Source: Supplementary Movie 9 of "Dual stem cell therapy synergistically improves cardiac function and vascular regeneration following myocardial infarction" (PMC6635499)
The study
The authors combine cardiomyocytes derived from human induced pluripotent stem cells (hiPSC-CMs) with a patch carrying human mesenchymal stem cells (hMSCs) in a rat model of myocardial infarction, and use cell culture to test how the cell types affect each other.

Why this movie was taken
It is one of three cardiomyocyte migration assay movies (hiPSC-CMs alone, with HUVECs, with hMSCs); this one is listed as the co-culture with HUVECs, human umbilical vein endothelial cells. hiPSC-CMs express GFP (green); other cells appear only in the grey transmitted-light image. Cells were plated in a two-well culture insert, 2 × 10^4 per well, and the insert was removed after 36 h, leaving a cell-free gap. Medium: RPMI with 2% FBS. Single panel: green cells at left, gap in the middle, unlabelled cells, presumably the HUVECs, at right. Time-lapse on a Lumascope 720, stated interval 3 min. The clock at top right is upside down and small; it seems to run from about 12:36 to 21:47 on one day, but the date is hard to read. No scale bar.

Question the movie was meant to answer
Do the hiPSC-CMs, the partner cells, or both change position relative to the gap and to each other, and in which direction?

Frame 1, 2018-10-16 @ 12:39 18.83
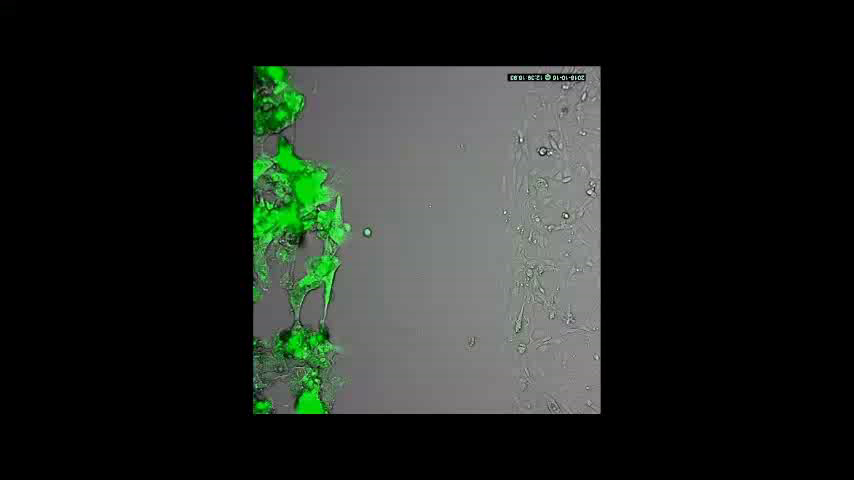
Two human cell populations face each other across a strip cleared by the culture insert, so at this stage they can influence each other mainly through the shared medium. The GFP-expressing cardiomyocytes are contractile cells; in other work they couple through N-cadherin junctions and gap junctions, and their sarcomeres and strong mutual adhesion usually make them slow to migrate. Endothelial cells normally crawl readily into free space, pushing out actin-driven lamellipodia, and they secrete factors that can act on cardiomyocytes. The assay asks which population moves, and whether it moves toward the other.

For now the gap is open. The cardiomyocytes sit in thick, cohesive clumps, joined by stretched cells with concave sides and narrow attachments, a shape that suggests they are pulling on their neighbours. One spindle-shaped cell at the margin lies along the edge rather than pointing across it. A single round cell just ahead is probably loosely attached or detached, not a migrating leader. Opposite, the presumed HUVECs cover their side as faint, flat, mostly elongated cells, with some rounded, refractile cells among them, rather than as a cobblestone sheet; the flat cells are barely resolved, so their cover is hard to judge. Low serum or incomplete attachment could contribute to the rounding. Their front still roughly follows the former insert wall. One frame cannot show movement or beating.

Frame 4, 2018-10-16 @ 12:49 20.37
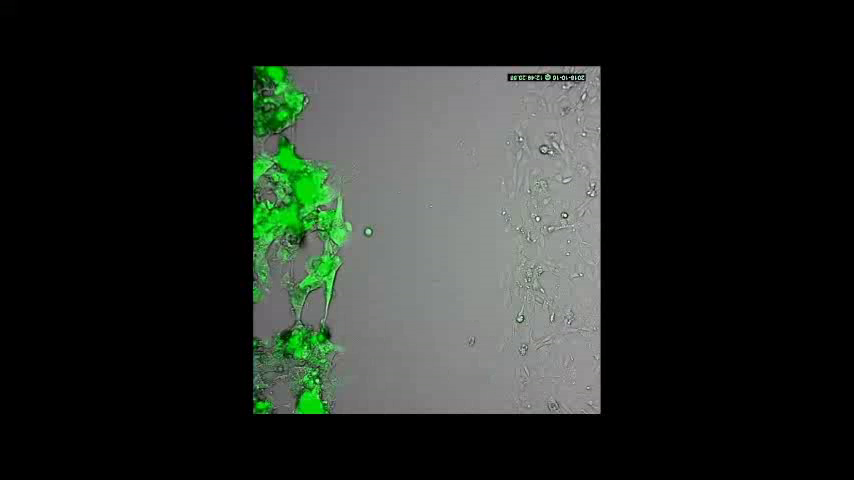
Neither population has closed the gap in these ten minutes, but the two sides differ in how actively they remodel. The presumed HUVECs are changing shape within their own zone. One elongated cell at the front has drawn its body into a compact, refractile ball, still tethered by a thin tail, and its body has shifted toward that tail, along the edge rather than into the gap. A neighbour has also become more compact. Probably actomyosin contraction is outpacing adhesion in these cells; retraction, weak attachment or rounding before division would look alike at this stage.

The cardiomyocyte clumps and the stretched cells bridging them keep their outline and attachments, consistent with a cohesive network under steady tension. A small rounded body that appears at the edge of one clump could be a bleb or a loose cell. The isolated round cell barely shifts, so it gives no evidence of crawling. Images this far apart cannot resolve beating.

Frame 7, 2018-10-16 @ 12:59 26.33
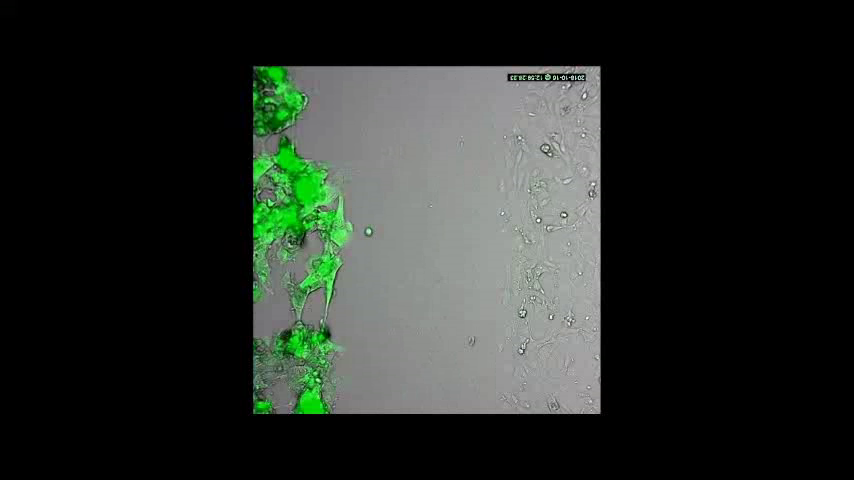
Several presumed HUVECs are still losing their spread shape, so this side is reworking its adhesions and cortex rather than advancing. The tethered cell at the front has moved a little further toward its thin tail, still along the edge, and its body now looks lobed instead of smooth. A compact neighbour has become an irregular, knobbly string, and a teardrop-shaped cell deeper in the population has drawn into a ball. Lobed outlines suggest blebbing, where cortical actomyosin pressure pushes out membrane that has come loose from the cortex. That makes simple mitotic rounding less likely for the two lobed cells, but blebbing accompanies contractile detachment, late division and early apoptosis alike, and no daughters or fragments settle it yet.

The cardiomyocyte network holds its margin, bridges and spindle cell in place, with no protrusion clearly entering the gap. After about twenty minutes, neither population shows net progress toward the other.

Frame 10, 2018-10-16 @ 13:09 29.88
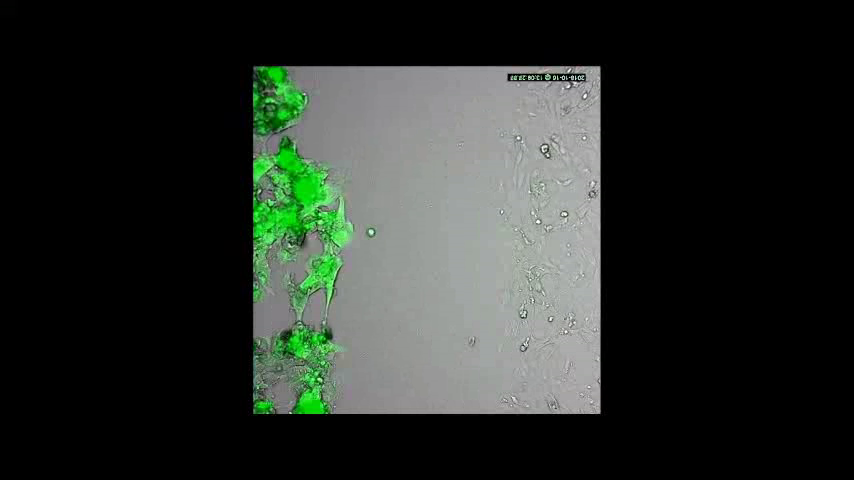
The presumed HUVECs keep remodelling in place, and some of the shape changes look reversible. The knobbly, string-like cell at their front has gathered into a smoother club with a short tail, as if the cortex had reattached and drawn its blebs back in. That weakens the case for apoptosis in this cell, whereas the neighbouring tethered cell stays lobed and compact. Deeper in, an elongated cell has largely lost its long process, probably by retraction, and a spindle-shaped one has widened into a crescent. A lobed cluster near the front has become looser, which could be blebbing or fragmentation. These cells are changing shape without directed advance.

The cardiomyocyte clumps and bridges keep their positions. The round cell ahead of them drifts roughly a third of its diameter farther into the gap, but it shows no protrusion or trailing tail, so slow displacement of a loosely held cell is more likely than crawling. It is not evidence that the cardiomyocyte front is migrating.

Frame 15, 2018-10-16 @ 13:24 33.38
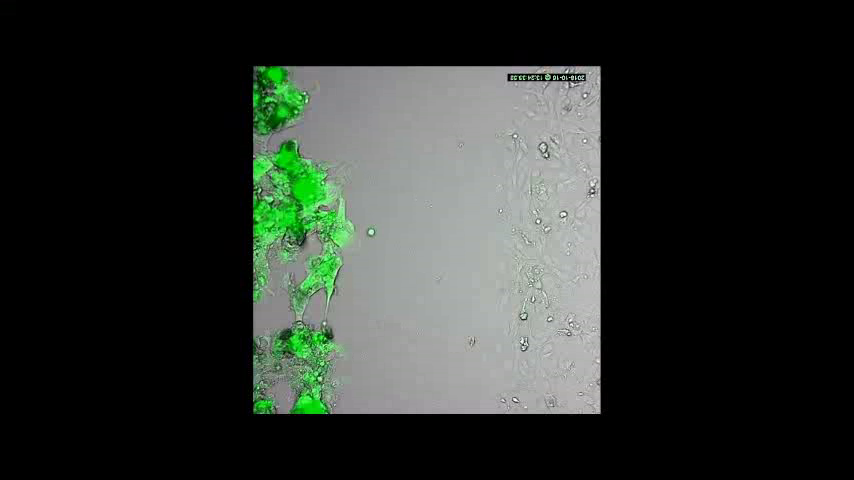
The presumed HUVECs are still cycling through contraction and shape change, with little net advance. The front cell that had smoothed into a club is lobed again. Repeated blebbing and smoothing suggests an unstable cortex under actomyosin pressure, so my earlier reading of its smooth phase as evidence against apoptosis was too strong; it could be recovering or dying. The neighbouring tethered cell remains compact, with a thin process running back along the edge. Farther along this front, two irregular cells draw into small refractile bodies, while a crescent-shaped cell deeper in loses its sharp outline, perhaps by flattening.

The cardiomyocyte network holds its bridges, but one clump's narrow tip becomes broader and rounder, probably through contraction or cell rearrangement. Thin, GFP-poor wisps at the main clump's margin seem to reach slightly farther into the gap. These could be early lamellae, from cardiomyocytes or unlabelled cells, but the shift is too small to call migration. The isolated round cell stays put, so its earlier drift did not continue.

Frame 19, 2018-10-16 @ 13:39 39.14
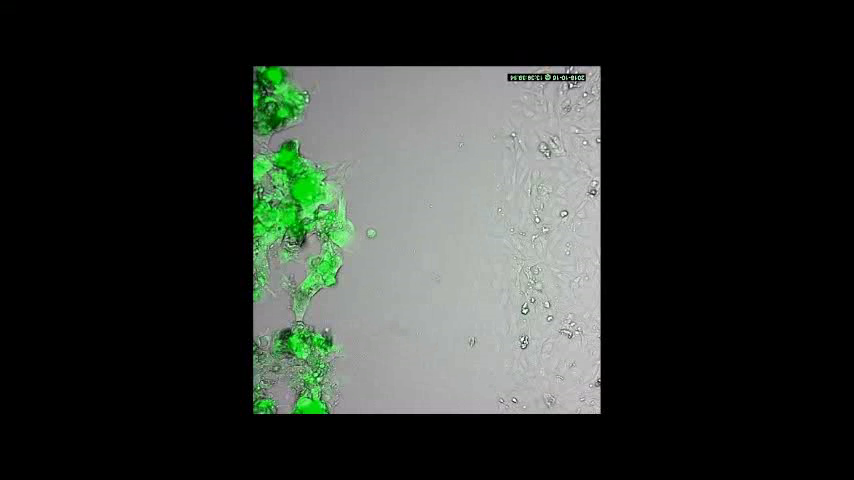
The cardiomyocyte network was carrying tension, and one of its bridges has now given way. The slender GFP-positive strand to the neighbouring clump stays taut for much of the interval, then disappears between consecutive images, leaving a blunt stump on the parent cell. The small bright body at its far anchorage also shifts away from the break. Recoil on both sides implies stored pull, probably from actomyosin or sarcomeric contraction, and the break near that anchorage suggests adhesion failed there. A severed thin process would look the same. The thicker bridge holds and probably now bears more of the load. This is retraction along the margin, not migration into the gap.

The isolated round cell looks paler and slightly broader, possibly flattening, though focus could contribute. Among the presumed HUVECs, the tethered cell shifts farther along the edge toward its tail and an elongated neighbour rounds up; their front still shows no clear advance.

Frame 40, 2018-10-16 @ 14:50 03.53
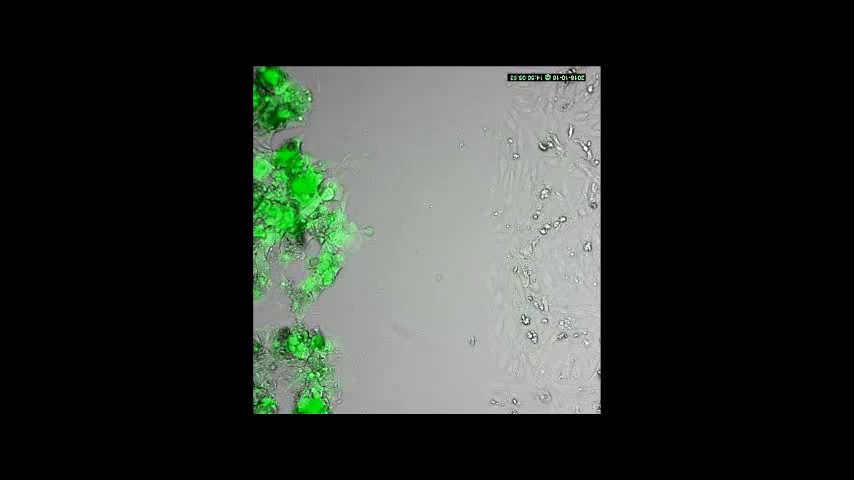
The cardiomyocyte side is now extending thin cell edges into free space while its clumps stay anchored. From beneath the blurred, raised margin, a translucent GFP-poor lamella spreads forward, tapers and meets the isolated round cell, which moves slightly back toward the clump. Actin-driven protrusion by a flat cell probably made this contact; whether it comes from a dim cardiomyocyte or a non-cardiomyocyte in the culture is unclear. The round cell stays compact, so any flattening has gone no further. The earlier wisps also reach farther out, making real protrusion more likely. Behind the margin, the open space between the main and lower clumps shrinks by roughly half as faint cell edges spread in from its sides, so these cells fill the network's own openings as well as exploring the gap.

The remaining thick bridge holds, but its smooth outline turns knobbly and its neck becomes fainter and ragged. It is probably thinning or losing adhesion under load, though softer focus may contribute. Nearby, a GFP-positive cell rounds up at the margin.

Among the presumed HUVECs, refractile cells line up into a chain, while the faint flat cells between and ahead of them edge slightly into the gap.

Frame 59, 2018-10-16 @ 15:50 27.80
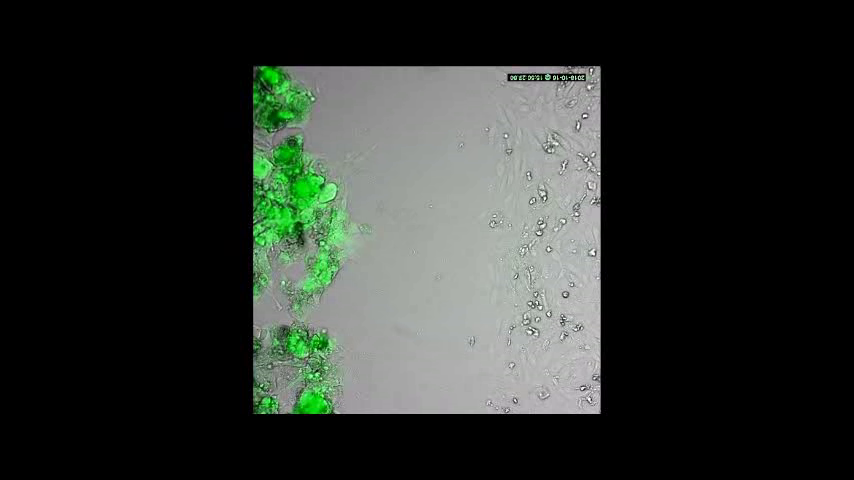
The cardiomyocyte side is still reorganising at its margin rather than migrating as a sheet. The GFP-positive cell that was rounding up draws in its elongated tail within about forty minutes and becomes a smooth, broad teardrop. Contraction after loss of adhesion fits, and swelling of an injured cell could add to it. Meanwhile, the isolated round cell loses its compact outline and becomes low and irregular where the lamella touches it. It is probably spreading now, although its forward position hardly changes. GFP-poor cells supply the clearest extension: one wisp reaches slightly farther, and a thin process extends again into the space below the main clump, where an earlier one had retracted. The curved translucent edge between the upper clumps has been there since the start; the space it encloses has narrowed a little. The thick bridge is reduced to a faint, thin neck. The clumps themselves stay anchored.

Among the presumed HUVECs, more cells become refractile, about a third more than an hour earlier. The chain breaks into smaller groups, but these and newly rounded cells behind them still follow the same line. One front cluster breaks into small bodies, making apoptosis more plausible there, though blebbing remains possible. Two refractile cells shift slightly gapward, perhaps carried by flat neighbours, but the gap stays wide.

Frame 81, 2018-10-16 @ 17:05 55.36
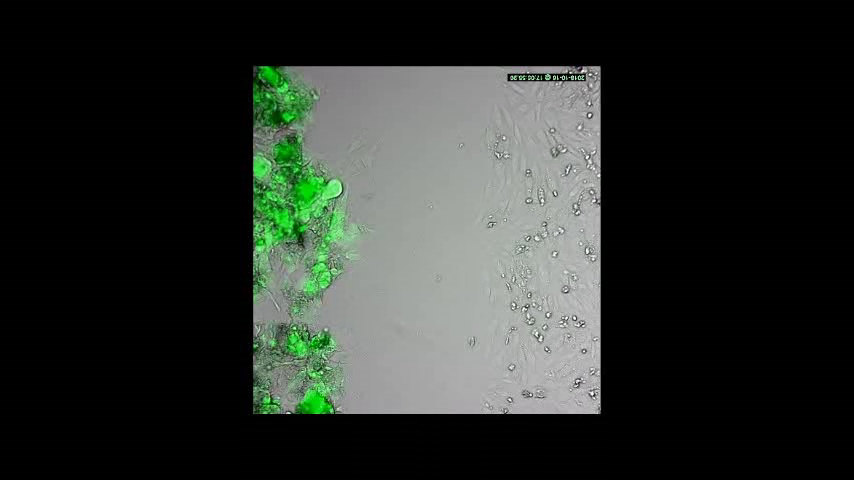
The presumed HUVECs advance slowly and unevenly as a loose group of flat cells, while the refractile cells among them mostly keep changing shape. The clearest step is near the upper end of the front, where faint, elongated cells extend farther into the gap and a refractile cluster shifts the same way; elsewhere the front gains almost nothing, and the average step is only a few per cent of the gap. Isolated bodies ahead of the front stay put, so this is not field drift. Lamellipodial crawling is likely, with the refractile cells probably carried along.

Across the gap, thin GFP-poor cells become more distinct ahead of the cardiomyocyte clumps, and the formerly round cell now has fine, flat extensions, supporting spreading. Behind them, the opening between the main and lower clumps goes on filling with faint cell edges, and a translucent veil spreads beside the thinned bridge. The GFP-positive teardrop progressively bulges outward into a round knob on a broad neck. Its smooth contour suggests contraction or swelling rather than crawling. Lower in this clump, cardiomyocytes stand out as separate balls, probably through rounding and weakened cell–cell adhesion. A short, weakly GFP-positive, spiky edge also reaches outward nearby, so some cardiomyocytes may be protruding, but the clumps remain anchored.

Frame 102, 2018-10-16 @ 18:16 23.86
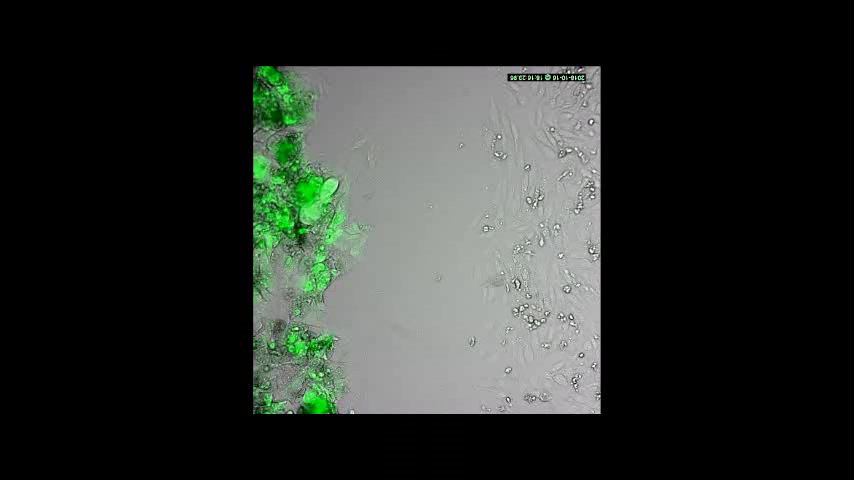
A cardiomyocyte at the margin is redistributing its volume back into the clump. The GFP-positive knob narrows progressively while a rounded lobe swells behind it, first visible as a small bulge and prominent by about 17:50. Similar GFP brightness and this reciprocal change suggest one dumbbell-shaped cell, with cortical contraction driving cytoplasm inward; two adjoining cells remain possible. The earlier outward bulge was therefore reversible and not a step of migration, and overall swelling alone no longer explains it well.

Lower down, the straight, thin process between clumps shortens and is lost within roughly half an hour, probably by retraction or detachment. The opening it crossed is now almost completely covered by thin, GFP-poor cell layers, so flat cells have sealed a hole in the network even though the outer margin has gained little. The weakly GFP-positive edge nearby becomes a broader, fan-like sheet, strengthening the case for cardiomyocyte spreading, but it too gains little distance. The flat GFP-poor cells ahead change shape without clear advance.

Among the presumed HUVECs, some refractile cells gather into tighter groups, and net closure is slight. A dark, streaky object lying over their front at 18:16 was not there in the preceding images; it is probably floating material, not a cell reaching across the gap.

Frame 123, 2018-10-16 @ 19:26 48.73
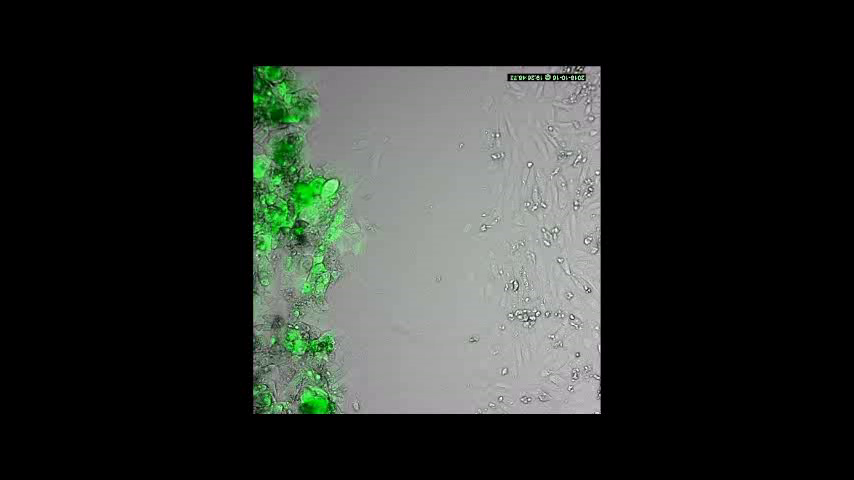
A cardiomyocyte at the margin loses its swollen shape from one end. The GFP-positive rear lobe stays smooth until about 19:00, flattens along its inner side, then becomes a low, granular area by 19:26. The outer knob widens a little, but not nearly enough to account for the lost lobe, so only a small part of the volume can be flowing back. Total GFP signal over the two lobes hardly changes, which argues against membrane rupture with leakage. Flattening of the rear lobe explains the change best; whether the lobes are one pinched cell or two neighbours stays open, and a small shift in focus could add to the granular look.

Ahead of the clumps, thin GFP-poor cells and the formerly round cell extend slightly farther into the gap, whereas the weakly GFP-positive sheet gains no ground.

Among the presumed HUVECs, a loose group of refractile cells packs into a row, probably through mutual adhesion or repositioning by flat neighbours. The front shows little net advance. Floating material crosses most of the gap toward the cardiomyocytes in about twenty minutes, far faster than these cells crawl, and carries no information about migration.

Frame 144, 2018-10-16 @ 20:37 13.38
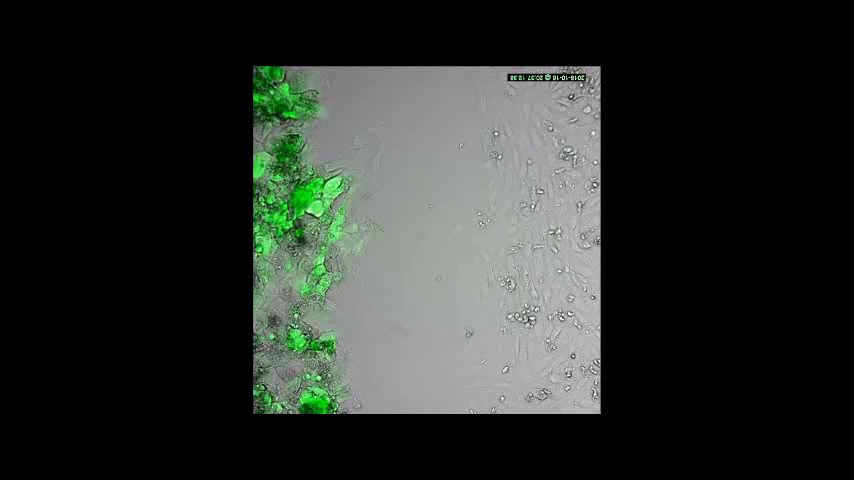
A cardiomyocyte at the margin regains a defined shape after flattening. The low, granular GFP-positive area forms a broad, smooth-edged lobe by about 19:50, then draws in and ends as a small, bright, compact body by 20:37. It keeps its GFP and can contract, so it is a living, intact compartment; reversible spreading followed by actomyosin contraction fits. As this lobe shrinks, the adjoining outer knob loses its smooth oval contour and becomes larger and pointed, with a spiky edge toward the gap. That probably marks new adhesion and protrusion. Some volume could also pass between them if they are still one cell, but two neighbours remain possible. Nearby, part of the weakly GFP-positive sheet draws into a smooth, rounded body, so its earlier spreading is also reversible.

The formerly round cell and other GFP-poor cells reach only slightly farther, and the clumps stay anchored.

Among the presumed HUVECs, the row's loose end regroups into a small cluster, while a lobed front cell breaks up into several small balls, through blebbing or apoptosis. The flat cells gain little ground, leaving the gap wide.

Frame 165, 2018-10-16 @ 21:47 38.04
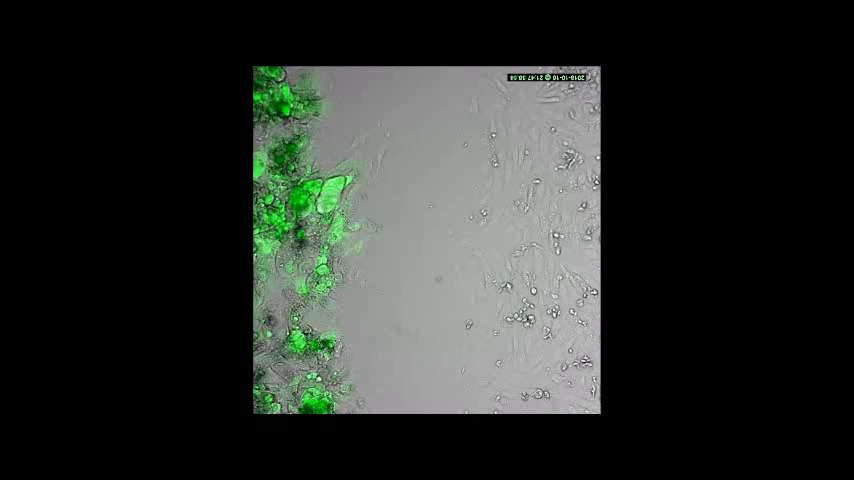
The two GFP-positive lobes at the cardiomyocyte margin come together into one smooth body. The compact inner lobe rounds up, elongates alongside the outer knob by about 21:02, and rounds and widens against it. By 21:47 the constriction between them is almost gone, while a small GFP-positive tip points into the gap. Reopening of a contracted neck within one cell fits best; tight packing or overlap of two cells could look the same.

Ahead of the clumps, a GFP-poor cell becomes a clear spindle with a fine process, probably polarising, but it lies obliquely along the edge and gains little ground.

Among the presumed HUVECs, some refractile bodies line up and others regroup, while one flat cell becomes distinct near the upper front. After nine hours, flat cells on both sides have edged gapward and have filled most openings inside the cardiomyocyte network, but the GFP-positive clumps remain anchored and the populations stay far apart. By itself, this movie cannot show whether HUVECs influence cardiomyocyte movement.

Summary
Two populations facing a cleared strip use free space differently. The cardiomyocytes form cohesive clumps, probably holding tension through adhesion and actomyosin, whereas flat cells with little or no GFP do most of the exploring. At 12:39 stretched cells bridge the clumps. One slender bridge breaks by 13:39, and the thicker one becomes ragged by 14:50 and thins to a faint neck by 15:50, as GFP-poor lamellae enter the gap. An isolated round cell contacted by one then spreads (15:50 to 17:05). Behind the margin, faint flat cell edges steadily fill the openings between the clumps; the space between the main and lower clumps is almost covered by 18:16. Some cardiomyocytes round up by 17:05, while a weakly GFP-positive sheet fans out by 18:16, gains little ground and partly rounds up again by 20:37. Two GFP-positive lobes at the margin swell, flatten, contract and come together between 17:05 and 21:47.

Opposite, presumed HUVECs repeatedly contract and bleb, and bright refractile bodies become more numerous until about 15:50, then level off. Flat cells among them edge forward, with most of the gain before about 16:00, although the earliest part may reflect the image becoming clearer. The distance between the faint leading edges shrinks by roughly a quarter to a third in nine hours, with both sides contributing, but the gap stays open.

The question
Partly answered. Both sides extend toward the gap, and so toward each other, but neither crosses it nor makes contact. Presumed HUVECs advance as a loose front of flat cells, while isolated bodies in the gap mostly hold position, arguing against field drift. On the cardiomyocyte side, 14:50 and 21:47 show GFP-poor cells leading. The brighter GFP-positive margin has almost no net advance, apart from short outward shifts at its edges, which could be spreading, rounding or blur rather than migration. In the companion movies, cardiomyocytes alone also show no net advance in about nine hours, and those facing hMSCs shift gapward slightly more, but only in their faint, blurred edges. With one field each and very different cell densities, this does not show whether HUVECs attract or hold back cardiomyocytes; replicates would be needed.

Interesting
First, GFP-poor cells lead the cardiomyocyte side from 14:50 and seal openings within its network. They could be non-cardiomyocytes, since cardiac differentiation of hiPSCs also yields fibroblast-like cells (PMC6978788), or cardiomyocytes with weak GFP or thin lamellae. Their protrusion is fairly certain; their identity is not. Openings also fill in the hMSC companion movie, so HUVECs are probably not required. Fixing afterward and staining for cardiac troponin T, vimentin and GFP would tell, as would repeating the assay with purified cardiomyocytes.

Second, the cardiomyocyte network remodels its connections: one bridge breaks by 13:39, another thins from 14:50, and separate balls appear by 17:05, even as flat cells close the spaces around them. Tension may be exceeding adhesion, or cells may be stressed. I am confident of the bridge break and moderately confident of tension. Low-dose blebbistatin, laser cutting, N-cadherin imaging and a viability dye could separate these.

Third, refractile, blebbing bodies increase by more than half among presumed HUVECs between about 13:40 and 15:50 and then plateau, while flat neighbours advance. Low serum or a medium unsuited to endothelial cells could cause detachment or apoptosis; reversible blebbing or division could contribute. The increase is clear, the cause uncertain. Caspase-3/7 and membrane-integrity dyes, compared with endothelial medium, would test this; CD31 staining would confirm identity.

